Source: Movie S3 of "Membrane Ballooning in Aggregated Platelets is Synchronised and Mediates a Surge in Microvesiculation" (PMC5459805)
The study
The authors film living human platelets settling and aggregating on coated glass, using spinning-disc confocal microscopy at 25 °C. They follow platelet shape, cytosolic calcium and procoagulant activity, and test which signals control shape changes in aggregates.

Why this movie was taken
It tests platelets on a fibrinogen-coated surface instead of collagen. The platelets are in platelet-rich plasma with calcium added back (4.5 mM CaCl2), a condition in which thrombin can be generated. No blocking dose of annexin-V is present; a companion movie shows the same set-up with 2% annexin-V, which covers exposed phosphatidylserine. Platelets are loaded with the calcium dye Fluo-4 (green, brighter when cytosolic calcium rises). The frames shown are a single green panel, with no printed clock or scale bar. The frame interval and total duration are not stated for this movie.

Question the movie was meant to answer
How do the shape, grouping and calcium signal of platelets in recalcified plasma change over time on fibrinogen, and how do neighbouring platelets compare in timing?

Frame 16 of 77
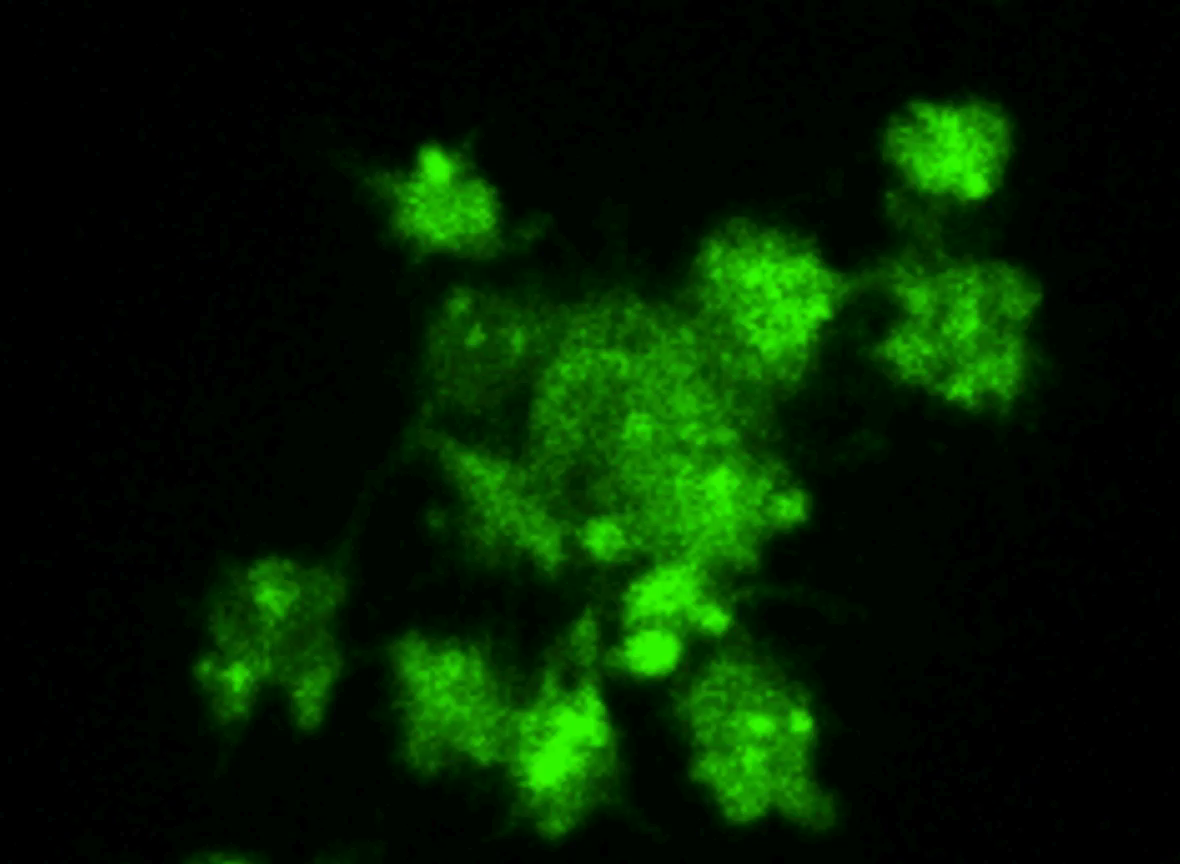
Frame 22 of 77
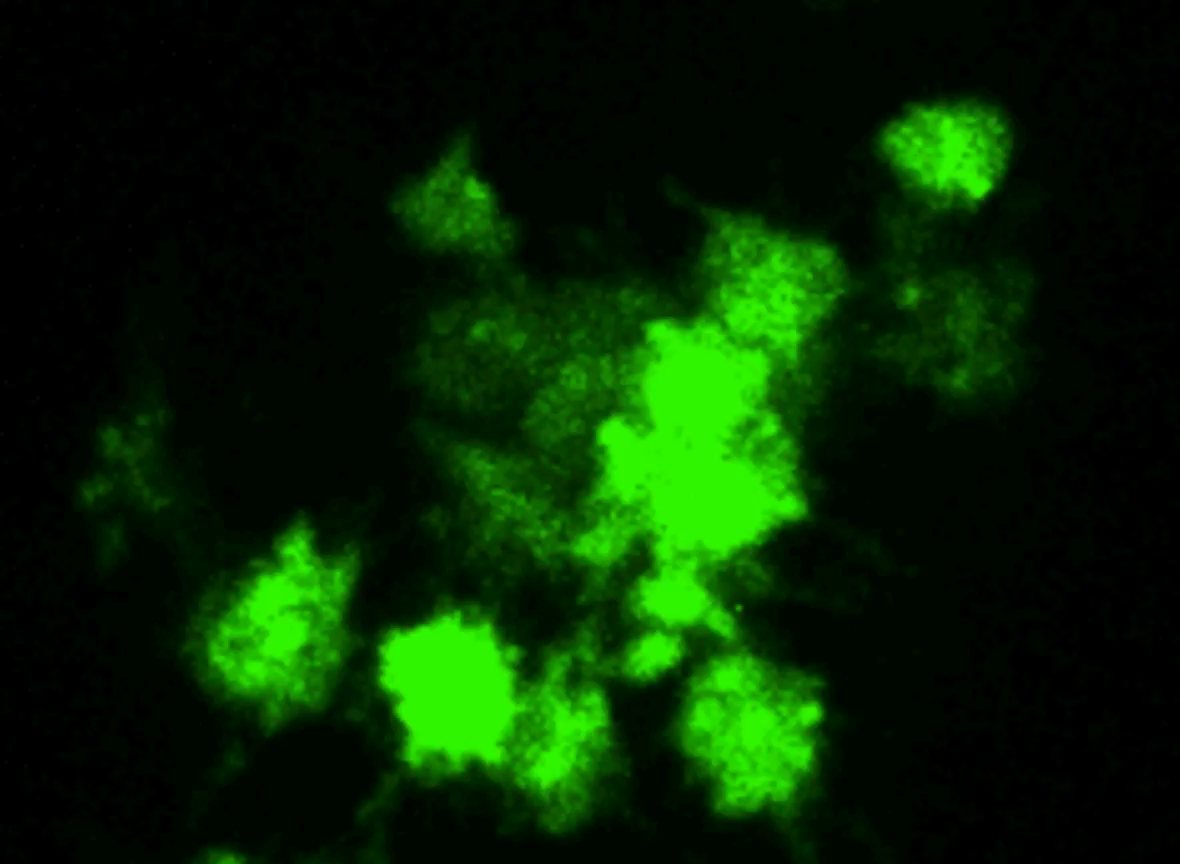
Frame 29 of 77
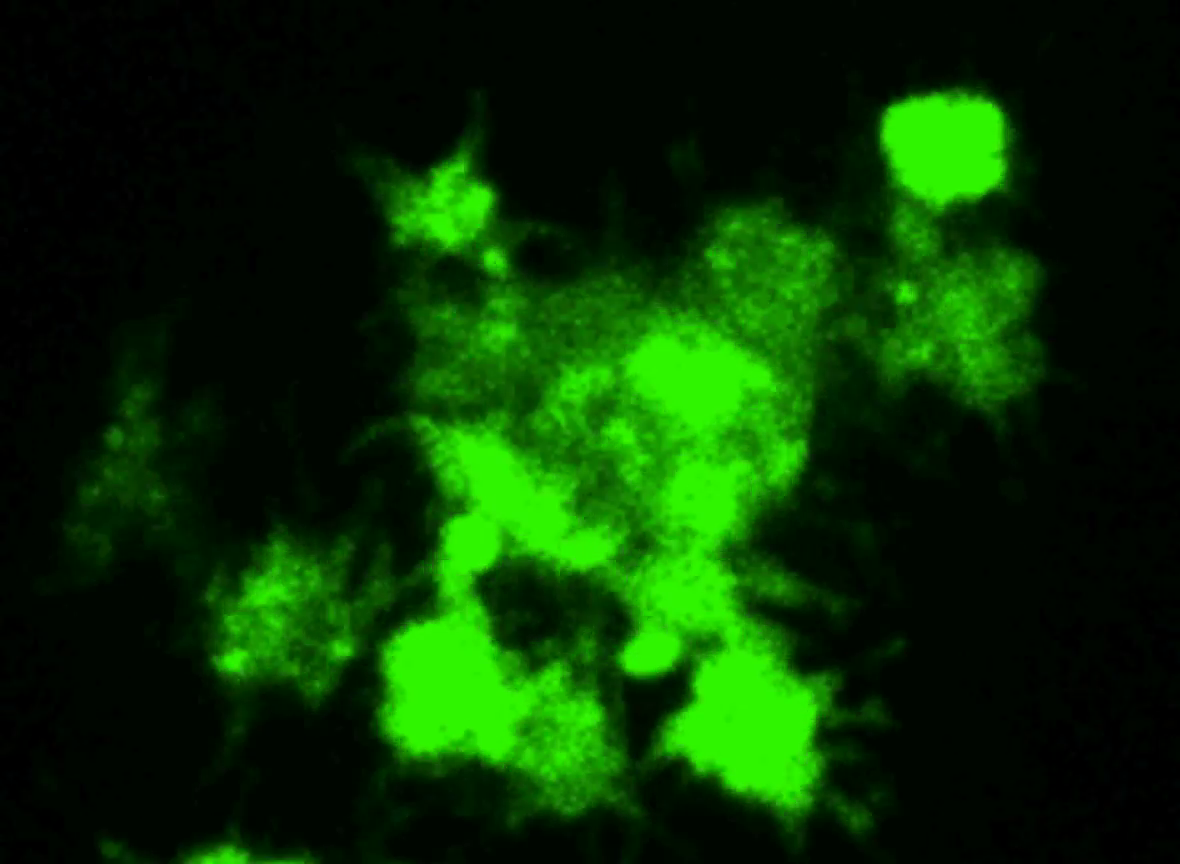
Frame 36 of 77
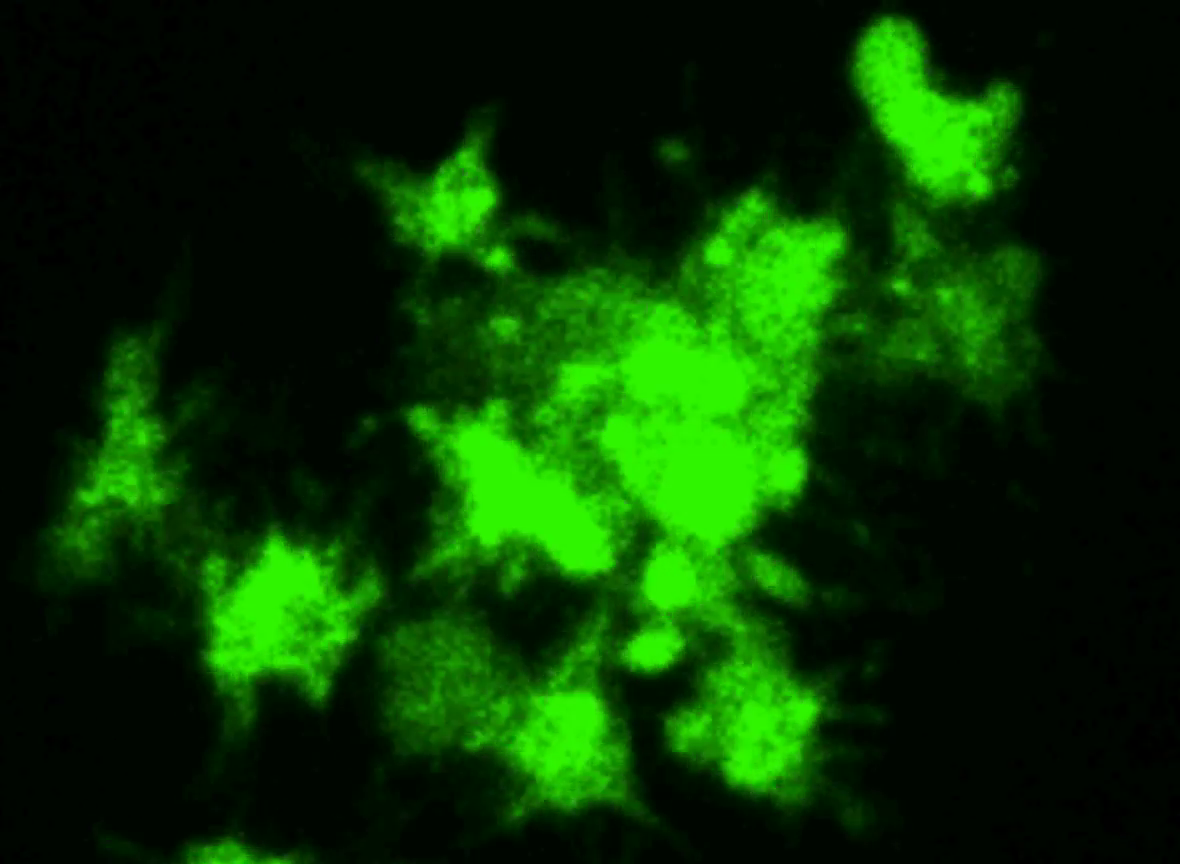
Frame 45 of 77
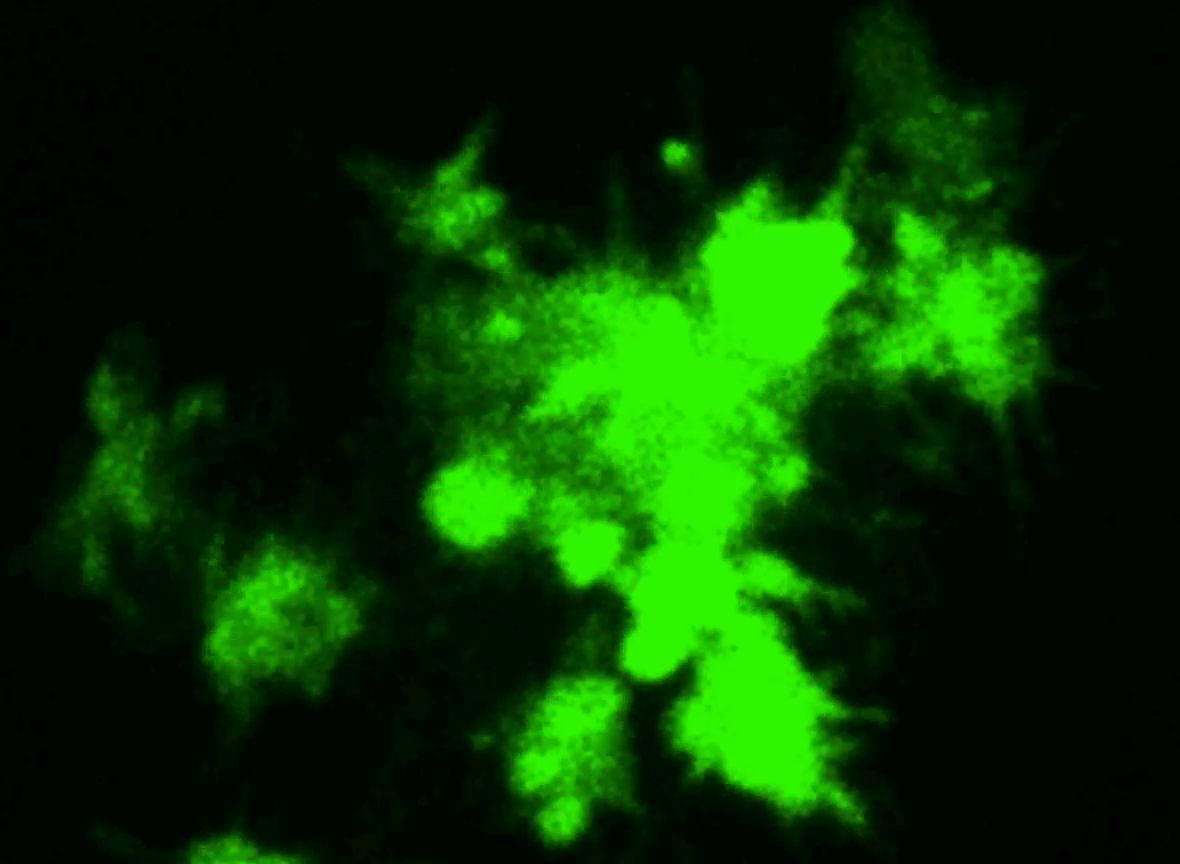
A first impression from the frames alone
A bleb from the first converted platelet docks on the wedge-shaped cell, and the next balloon forms at about the docking site. Seen: a smooth saturated sphere stands off the first converted platelet (24-27), touches the wedge-shaped cell while a neck links it back (29), and stays against it after the neck is gone (31). It then becomes indistinguishable from that cell (33-36). By 40 a larger smooth sphere sits at almost the same place. The wedge cell flares around first contact and stays high afterwards. The notes treat this sphere as the wedge cell's own balloon. Inference: it could instead be the docked bleb refilled or fused, or a balloon nucleated where the bleb attached. Either would be a way of passing conversion between selected neighbours, for example through local thrombin made on the bleb's phosphatidylserine. It is one event in one movie, and chance overlap is possible.

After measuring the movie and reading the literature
Shed platelet bubble touches a neighbour, then vanishes
In one event, a membrane bubble from an activated platelet came to rest against a neighbour whose calcium rose to a lasting high in the step when the two visibly joined, but the bubble's full-size outline vanished before the neighbour grew its own bubble nearby, so a handover or trigger is untested.

The tests that would settle this finding cannot be run here: fusion needs z-stacks and two-colour membranes, and a trigger needs a thrombin or phosphatidylserine probe and many scored contacts. What follows rests on one docking event in one aggregate.

Platelets that turn procoagulant stop spiking, hold high calcium and swell into smooth balloons. The first reader asked whether a balloon from one converted platelet was handed to its neighbour.

The first half is seen. At frame 23 a bulge leaves the converted platelet and by 24 it is a sphere of steady radius, about 29 px, on a thin neck. It moves toward the wedge-shaped neighbour, bridges both cells at 29, loses its neck at 30 and stays against the wedge through 33, while the image shifts by no more than about 2 px per step. In the step when the join becomes visible the wedge makes its largest calcium rise of 63 steps, from 111 to 244, and remains high. Ten of eleven other regions barely change; one rises modestly. The sphere already abutted the wedge's dim edge a frame earlier, so which came first, touch, calcium or shape change, is unresolved.

The second half needs correcting. The sphere-sized outline is visible at 33 and absent at 34-36, three independent frames, since 37 repeats 36. At 38 a smaller bulge appears on the wedge's left edge, about one sphere radius from the old centre, then swells until it covers most of the old site. The platelet that shed the sphere fades over the same frames. The simplest reading is two balloons: one shed and lost, one the wedge's own.

Several measurements count against certainty. Part of the old footprint stays saturated at 34-36, and fits at 35 and 36 return small bumps that could be wedge edge or a shrunken remnant. Wedge saturated area doubles at 33, just before the loss. Saturation prevents any mass balance.

Whether contact helped trigger the plateau is untested. The timing is 1 of 1, chosen after the fact, with a chance coincidence near 3 in 32. A partner cell pressed against the converted platelet's body never held a comparable plateau, although that is not bleb contact.

The paper shows this aggregate in Fig. 3B, apparently arrowing the wedge-site balloon, and credits diffusing thrombin. Docking is not described. Shed vesicles coaggregating with platelets is an older report known to me here only by title. No second docking appeared in sampled frames of three other movies, a weak negative.

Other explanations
1) Contact helped trigger the wedge's plateau (about 0.15; compatible with the reading above). FOR: 1 of 1 scored docking coincides with the wedge's largest calcium step, not shared by 10 of 11 other regions. AGAINST: chosen after the fact; a single onset within one step of contact by chance is about 3 in 32 independent frames of 23-60 (my estimate). The sphere already abutted the wedge's dim edge at 28 (gap values 118-130, equal to wedge level), so touch may precede the rise, or the wedge's own change may have drawn the bleb in; order is unresolved. The partner cell lay against the converted platelet's body from 21 on and never passed 180, though that is body, not bleb, contact.
2) Sphere shrank into, fused with, or was refilled by the wedge (about 0.15). FOR: residual saturation and bumps, area rise at 33, late overlap. AGAINST: three frames without a sphere-sized outline and a new origin.
3) Balloon nucleated at the attachment patch (about 0.1). AGAINST: starts one radius away; not excluded at this resolution.
4) Sphere left the plane: no global shift or sharpness change, local z-movement not excluded; a possible way it vanished within the main reading.
5) Sphere always the wedge's own balloon: contradicted, it leaves the first cell on a neck.

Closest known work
Nearest opened: PMC5459805 (source, opened). Same: this aggregate, sustained calcium before ballooning, thrombin coupling. Differs: no bleb docking.
PMC13365112 (opened, passages): platelet microparticles under flow; its reference list names Holme 1998, 'Microvesicles bind soluble fibrinogen, adhere to immobilized fibrinogen and coaggregate with platelets' (title only; not opened). Same: shed membrane associates with platelets. Differs: bulk, much smaller vesicles.
PMC6012506 (opened, passages): ballooning by swelling and break-up into vesicles; no neighbour docking in the passages found.
PMC6717295 (abstract only): microparticles from ballooned platelets coat leukocytes.
Left as new: one live example of a roughly 1.5 um tethered bleb coming to rest on a neighbouring platelet.

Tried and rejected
Global drift or focus jump (no). Field-wide calcium step at 28-29 (no, though 1 of 11 regions rose by 44). Saturated-area balance for absorption: uninformative, because area is erratic (6928, 4239, 3912, 8010, 7834 px at 29, 30, 32, 33, 34) and capped by saturation. Threshold conversion times for all 12 regions: unreliable, only 4 gave an onset with the strict rule (first 21, centre 22, wedge 29, upper-right 39), missing cells that visibly brighten; no contact-versus-distance statistic is claimed. Second docking in other movies: none in sampled frames.

